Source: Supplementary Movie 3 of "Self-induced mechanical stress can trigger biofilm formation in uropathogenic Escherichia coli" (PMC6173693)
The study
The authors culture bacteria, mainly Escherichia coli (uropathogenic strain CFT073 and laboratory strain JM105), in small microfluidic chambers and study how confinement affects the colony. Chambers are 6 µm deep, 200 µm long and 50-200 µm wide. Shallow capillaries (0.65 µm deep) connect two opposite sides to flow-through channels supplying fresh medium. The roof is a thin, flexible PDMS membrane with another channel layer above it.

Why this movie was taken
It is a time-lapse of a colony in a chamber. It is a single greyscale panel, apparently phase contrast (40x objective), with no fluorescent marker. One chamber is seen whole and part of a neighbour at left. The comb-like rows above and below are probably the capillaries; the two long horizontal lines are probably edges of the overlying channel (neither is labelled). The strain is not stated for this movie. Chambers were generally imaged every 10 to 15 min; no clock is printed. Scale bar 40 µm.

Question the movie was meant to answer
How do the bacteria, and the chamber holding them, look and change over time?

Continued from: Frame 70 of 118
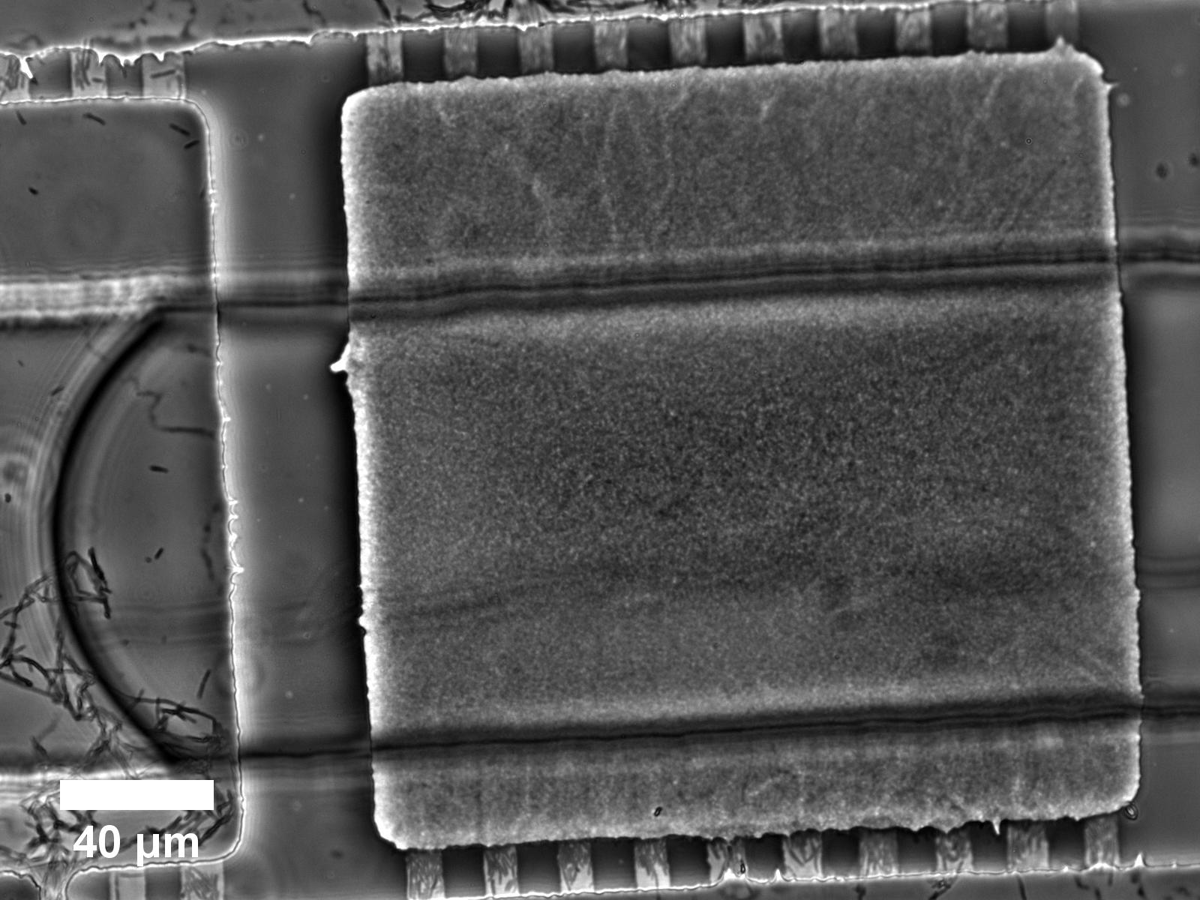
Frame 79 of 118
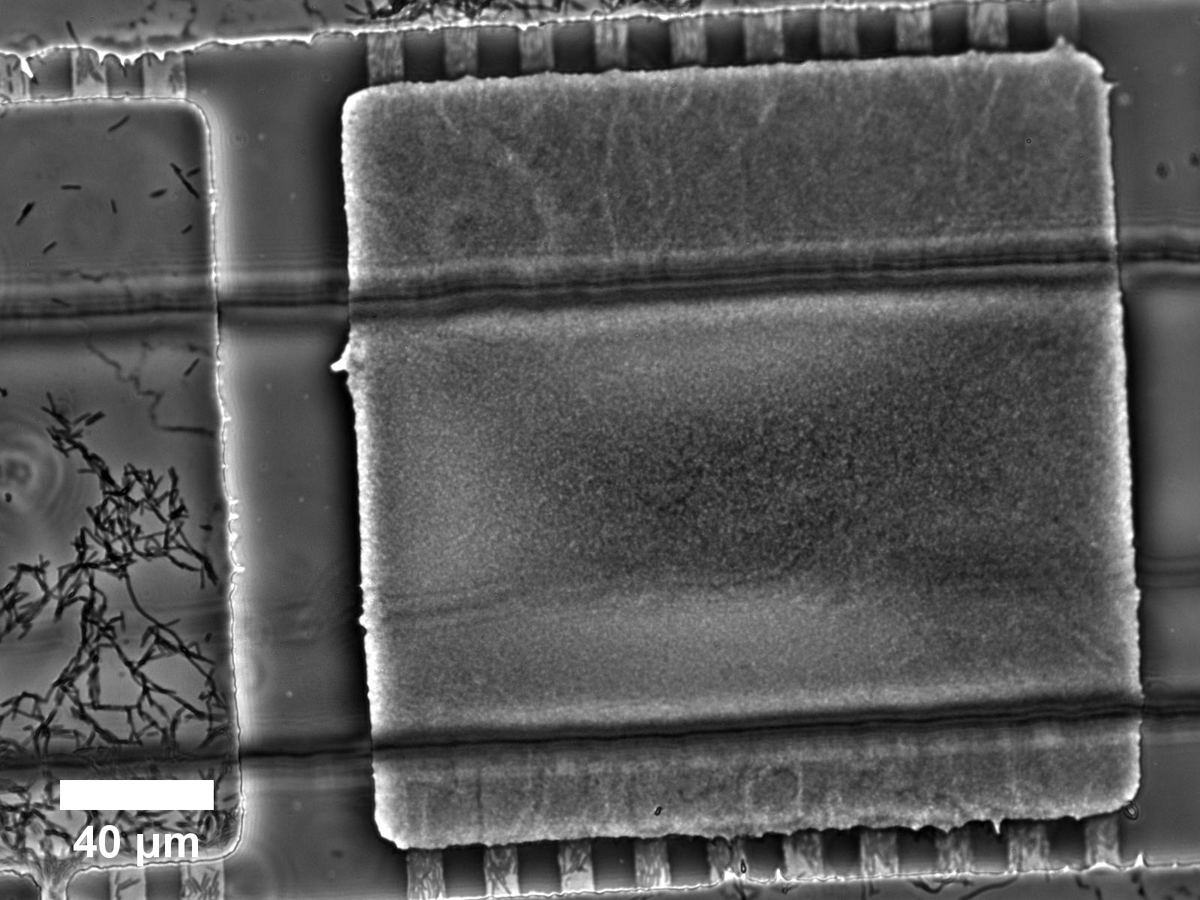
The attached bacteria next door are expanding into a branching colony while the packed colony changes mainly beneath the overlying channel. The network advances about 40 µm further into its chamber, and cell number clearly rises. Nine frames, roughly 1.5 to 2 h, would allow several E. coli divisions, so growth could account for much of this, with some arrivals. Branches shift as a unit, and the leading clump, apart from the lower branches at frame 76, meets them again by frame 77, so cells cohere but are loosely anchored.

In the packed colony, the smooth, brighter zones strengthen near the left wall and especially along both channel edges, where they become about one and a half times as bright as the centre. They frame a darker, grainier middle. The front has left, so its passage is an unlikely direct cause. The pattern may reflect the thin roof bowing under cell pressure, or uneven packing, but a pressure change in the overlying channel is possible. The side walls stay straight.

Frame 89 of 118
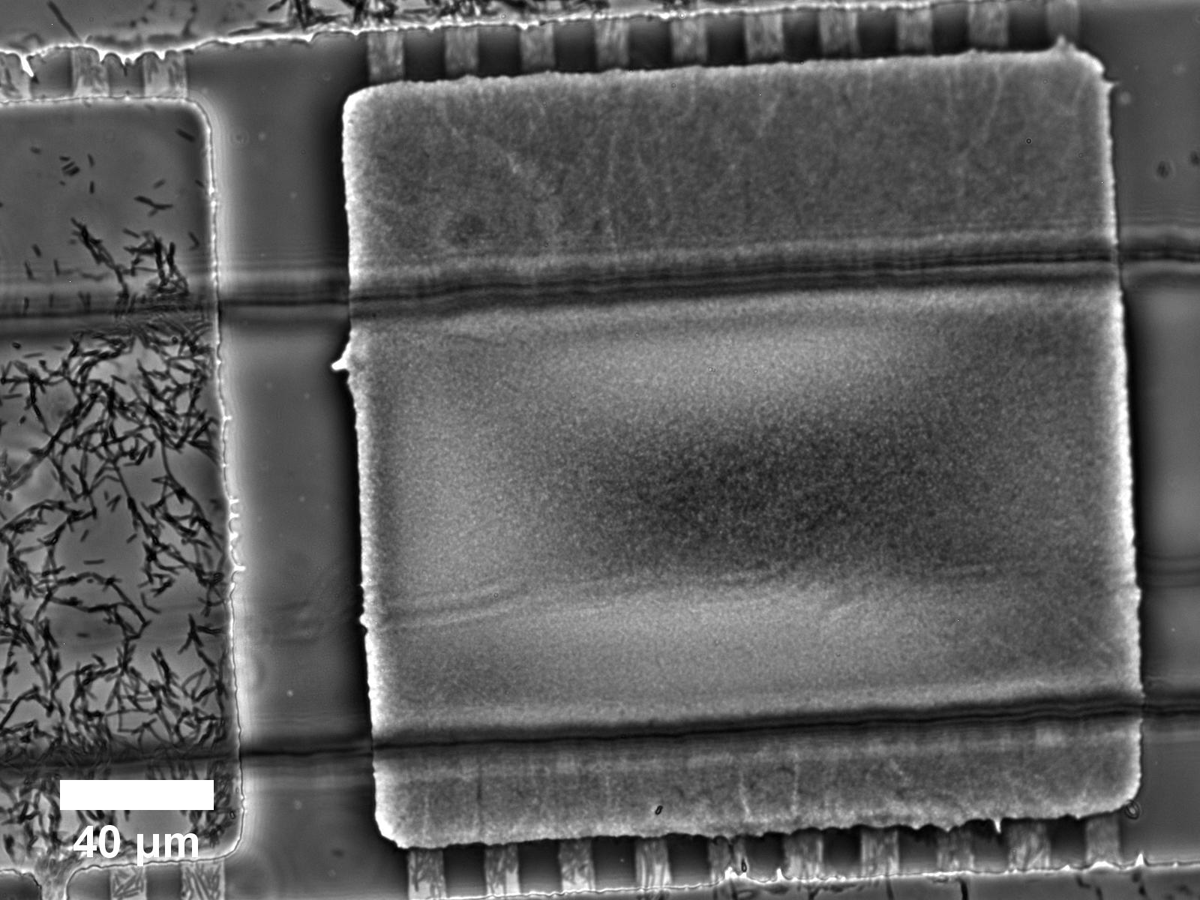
The packed colony is probably now pushing its thin roof upward. The smooth bright zones strengthen steadily along both overlying-channel edges and the left wall, and begin to form on the right. They narrow the dark, grainy centre into an oval, while the strips outside the channel hardly change. A membrane clamped at the channel edges and chamber walls should bow in this way, with its slopes bending light around the middle, as cells keep growing with nowhere to spread. The slow, one-way build-up favours growth pressure, and the neighbour under the same channel shows no matching pattern, which weakens my alternative of an overhead pressure change. Uneven packing could contribute, and height is not measured. The side walls stay straight.

Next door, the attached bacteria clearly multiply and fill gaps, turning the open network into a denser mesh of short bundles. A chain beyond the upper channel edge at frame 84 is gone by frame 86, yet a new tuft grows there by frame 89, so attachment remains loose while division, perhaps with arrivals, drives expansion.

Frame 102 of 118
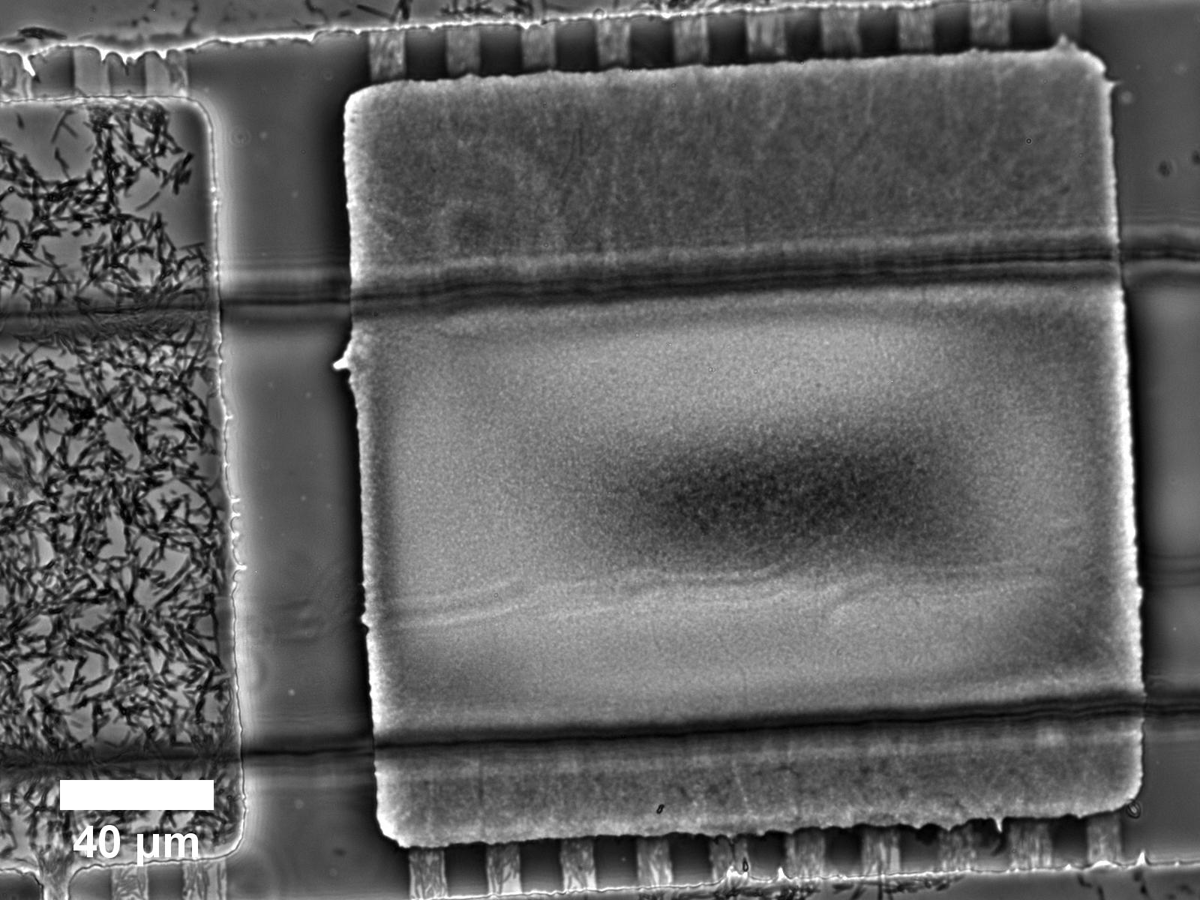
The packed colony is probably still lifting its roof, and the bulge is becoming a closed dome. The bright slope zone that was only starting on the right strengthens steadily until it nearly encircles the dark, grainy centre, which shrinks to a smaller oval. This one-way change takes roughly 2 to 3 h if frames are 10 to 15 min apart, a pace that suits continued cell growth. The footprint and side walls hold, so the flexible roof appears to yield first. Outside the overlying channel, where the roof is probably stiffer, the main change is that the pale streaks fade, perhaps as packing evens out there.

Next door, the attached bacteria multiply into a dense mesh with only small gaps, yet show no such pattern, as expected while open floor lets cells spread without loading the roof. Above the channel, tufts shift, detach and regrow before cells extend to the upper capillaries by frame 102, so attachment there stays loose. The large clump in the upper flow channel is gone, probably flushed away.

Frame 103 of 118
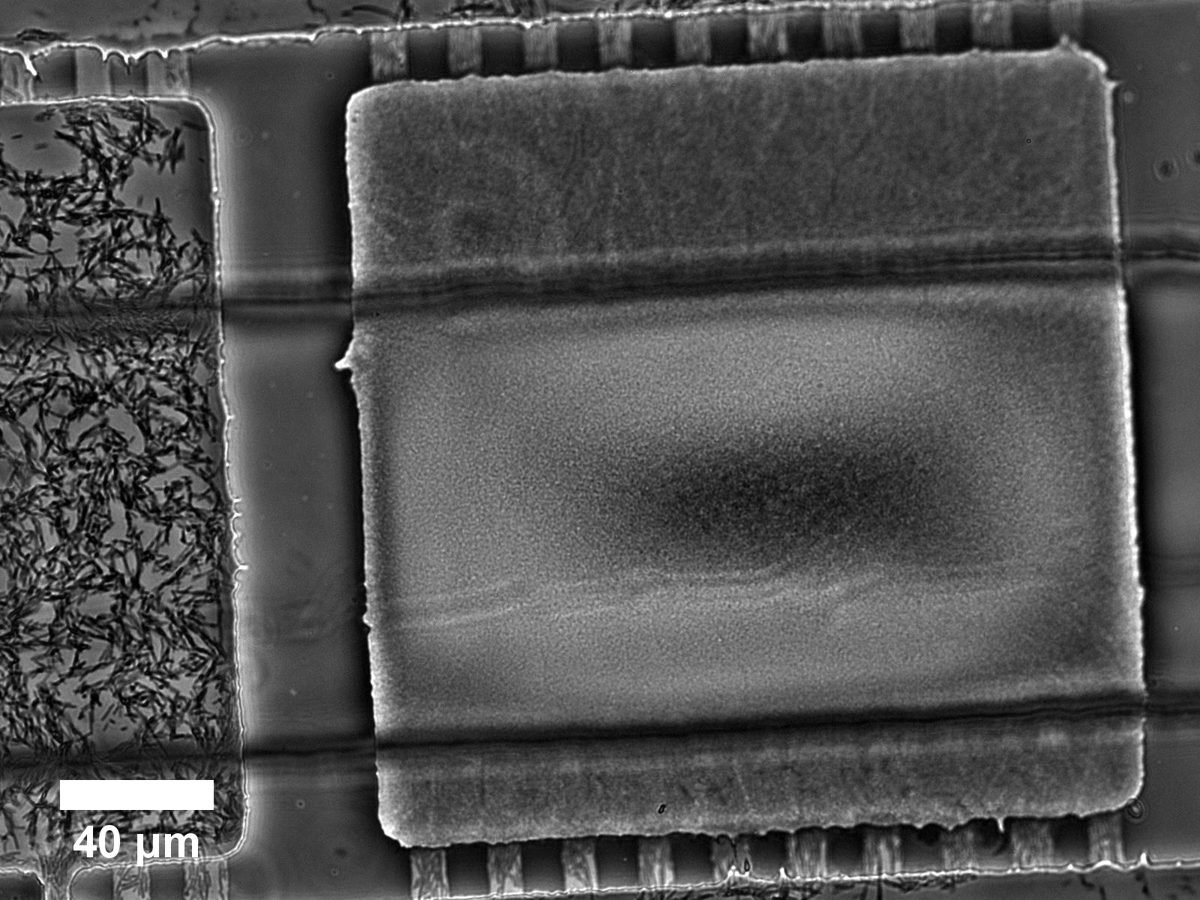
The packed colony did not visibly change its overall form over this single interval: its dark centre keeps the same area, about 3,000 µm², and the surrounding bright slope zone and straight side walls hold. That fits slow loading of the roof by growth, because one interval should add little to a bulge that took hours to build.

The view refocuses here, and the chamber walls become about as sharp as at the movie's start. The bacteria still show only fine, faint grain, about seven times weaker near the upper capillaries than in frame 1. The loss of distinct rods is therefore a real change in the packed colony, as expected from stacking, and not focus drift.

Next door, the attached bacteria rearrange more than in the intervals just before, while floor cover hardly rises. Several gaps in the mesh change shape, an opening just above the lower channel edge now holds short, separate rods, and the tufts near the upper capillaries are again redistributed. Linked cells are probably still sliding and pivoting as neighbours push or fluid tugs on them, although a disturbance or longer pause at the refocusing could contribute. Open floor still lets this colony relieve crowding.

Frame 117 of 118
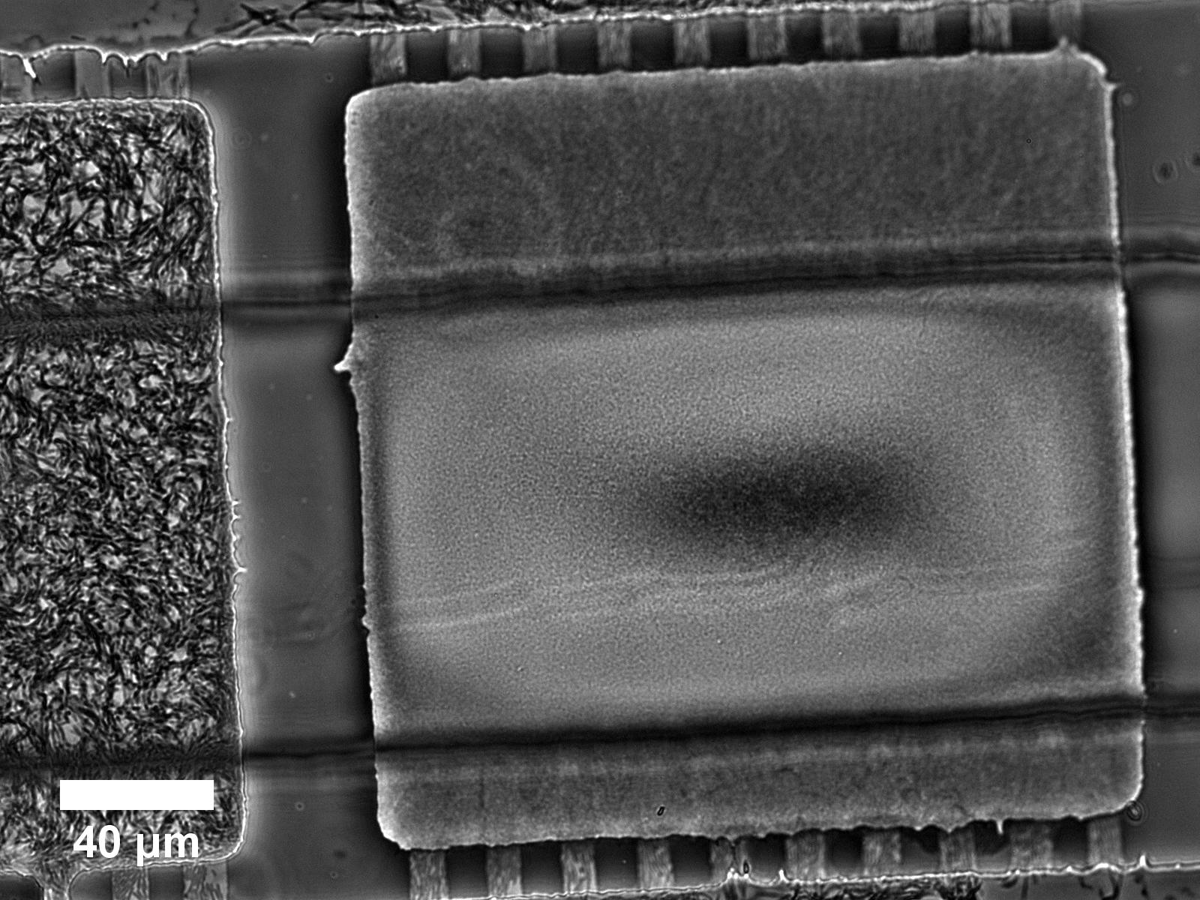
The neighbouring colony is running out of open floor and its cells are becoming locked in place, repeating the stage the packed colony passed near the movie's start. The large gap near its upper wall closes mostly by frame 105, within about 20 to 30 min. That leaves time for only about one fast E. coli division, so linked cells probably also spread or were carried in. The remaining gaps then shrink gradually, and by frames 115 to 117 rods overlap in tangled bundles, as expected when new cells stack into the chamber's depth. Until frame 104 the mesh slid so far between frames that little stayed in place, whereas by frame 117 most bundles hold their positions, as crowded neighbours would make them do. It still shows no dome pattern, which fits a roof not yet loaded.

The packed colony is probably still slowly raising its roof: from frame 104 the dark centre contracts from about 2,600 to 1,800 µm², and the bright slope zone fills in around it. The contraction slows by about half, so growth may be nearing balance with the roof's resistance or with escape, but this shading is not a measure of height. Its footprint and side walls hold. Rod clumps reappear in the upper flow channel, by regrowth or recapture.

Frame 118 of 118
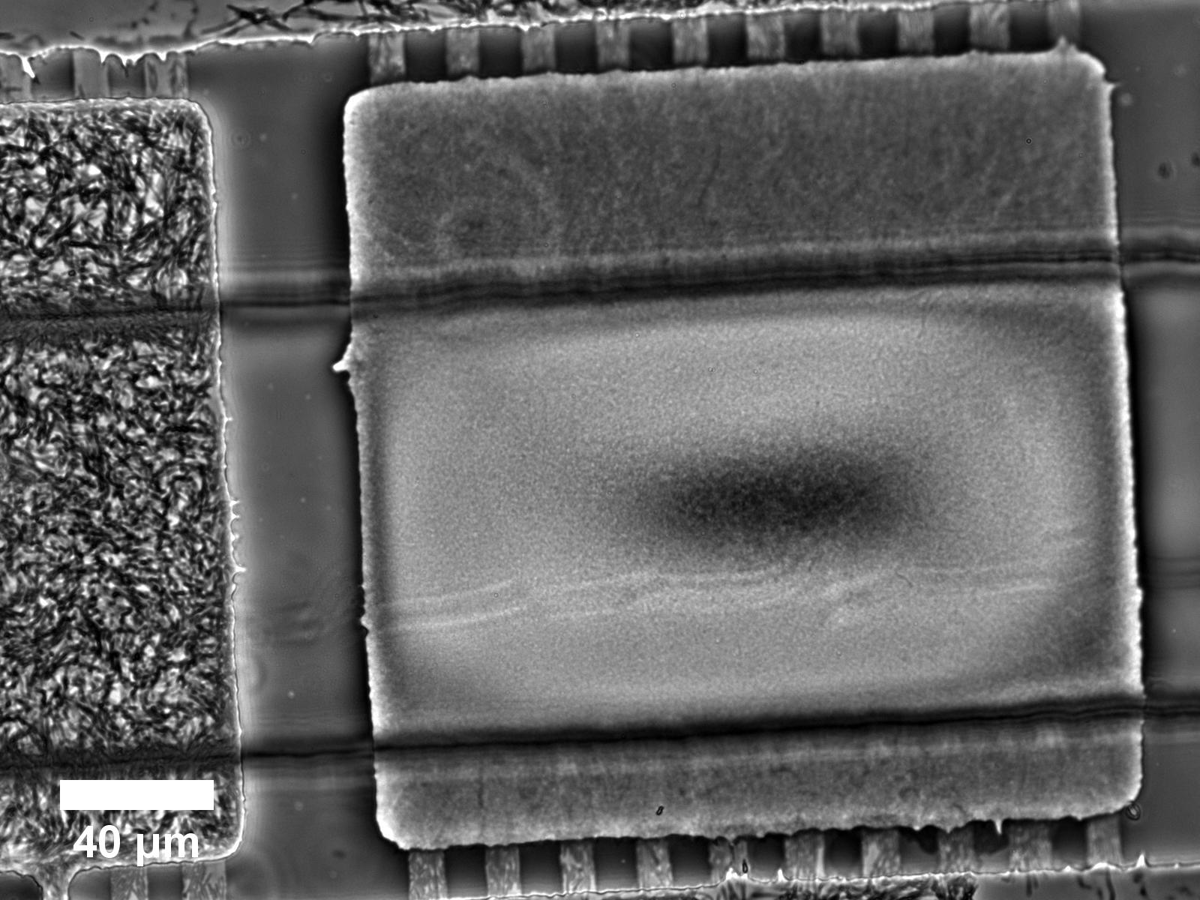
The packed colony did not visibly change over this last interval, probably 10 to 15 min. Its dark centre keeps nearly the same size and place, at about 1,700 to 1,800 µm², the bright slope zone still surrounds it, and the side walls stay straight. If growth is lifting the roof, one interval should add too little to see, and it cannot show whether the bulge has reached a limit.

The grain softens across the colony and the neighbour's rods blur too. The chamber walls soften with them and the whole view brightens, as it looked before the refocusing at frame 103, so this is a change of focus rather than cell shortening or lysis.

Next door, the attached bacteria keep their tangled, nearly gap-free mesh, with most bundles in the same places and no dome pattern. The two colonies probably still represent different stages of crowding: one filling its chamber, the other loading its roof.

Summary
Bacteria fed through shallow capillaries grow in a closed chamber, which probably holds most of them back, so crowding turns growth into pressure. Times assume 10 to 15 min per frame, at least 20 to 29 h overall, since some early intervals look longer. At frame 1 the colony nearly covers its floor, and the last gaps close by frame 9 (1 to 2 h or more). Through frame 35 separate rods give way to an even, fine-grained mass, most likely by stacking. Pale streaks near the upper capillaries appear by frame 44, persist for hours while slowly rearranging, then fade by frame 102. From about frames 63 to 70 a smooth bright zone spreads inward beneath the overlying channel and shrinks a dark centre to a small oval, more slowly near the end. This is probably the thin roof bowing upward under growth pressure. Next door, linked rods settle beside a gap in the lower wall from frame 29, fill that strip, push into the open floor at frames 62 to 67, and form a dense mesh whose cells lock in place after frame 104.

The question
The movie answers partly. The bacteria change clearly from a loose, disordered layer of distinct rods (frame 1) to a packed mass with no resolvable cells (frames 26 to 35), within a fixed footprint. Refocusing at frame 103 makes the walls as sharp as at the start but does not bring the rods back, so this is not focus drift. The side walls stay straight throughout. The roof region changes progressively: weak zones by frame 70, a nearly closed ring at frame 102, and a dark oval of about 1,700 µm² at frame 118. The delay, the one-way course and the absence of this pattern next door favour growth pressure over an overhead pressure change. The study's confocal side view (Supplementary Movie 2) supports it: there a colony thickens at its centre from about 11 to 15 µm in 2 h while its edges stay near 7 µm. In this movie height, force, cell shape, growth rate, viability and any matrix are unmeasured, and the passing plug complicates frames 1 to 73.

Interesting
Bacteria next door form cohesive, branching networks (frames 36 to 102), whereas the main colony is already a disordered crowd when first seen. In other E. coli, adhesins concentrated at the cell poles link cells into chains (PMC12511318), and chains can arise from cells that divide without separating (PMC13534694). I am confident of the cohesion and unsure of its cause. Adhesin mutants or reporters, with lineage tracking, would test it.

The main colony covers its floor by frame 9, yet the dome pattern appears only near frames 63 to 70, at least 9 to 15 h later. Growth may slow under crowding, or escape through capillaries may offset it; earlier bowing may also have been hidden by the plug. I am fairly sure of the delay only. Confocal roof height, a growth-rate reporter and counts of escaping cells would separate these.

Pale streaks lie near the capillaries for hours, some holding their places and others being replaced, then fade. They could be aligned outflow lanes, packing boundaries, matrix or roof strain; I am unsure which. Sparse fluorescent cells, matrix stains and blocked capillaries would distinguish them.

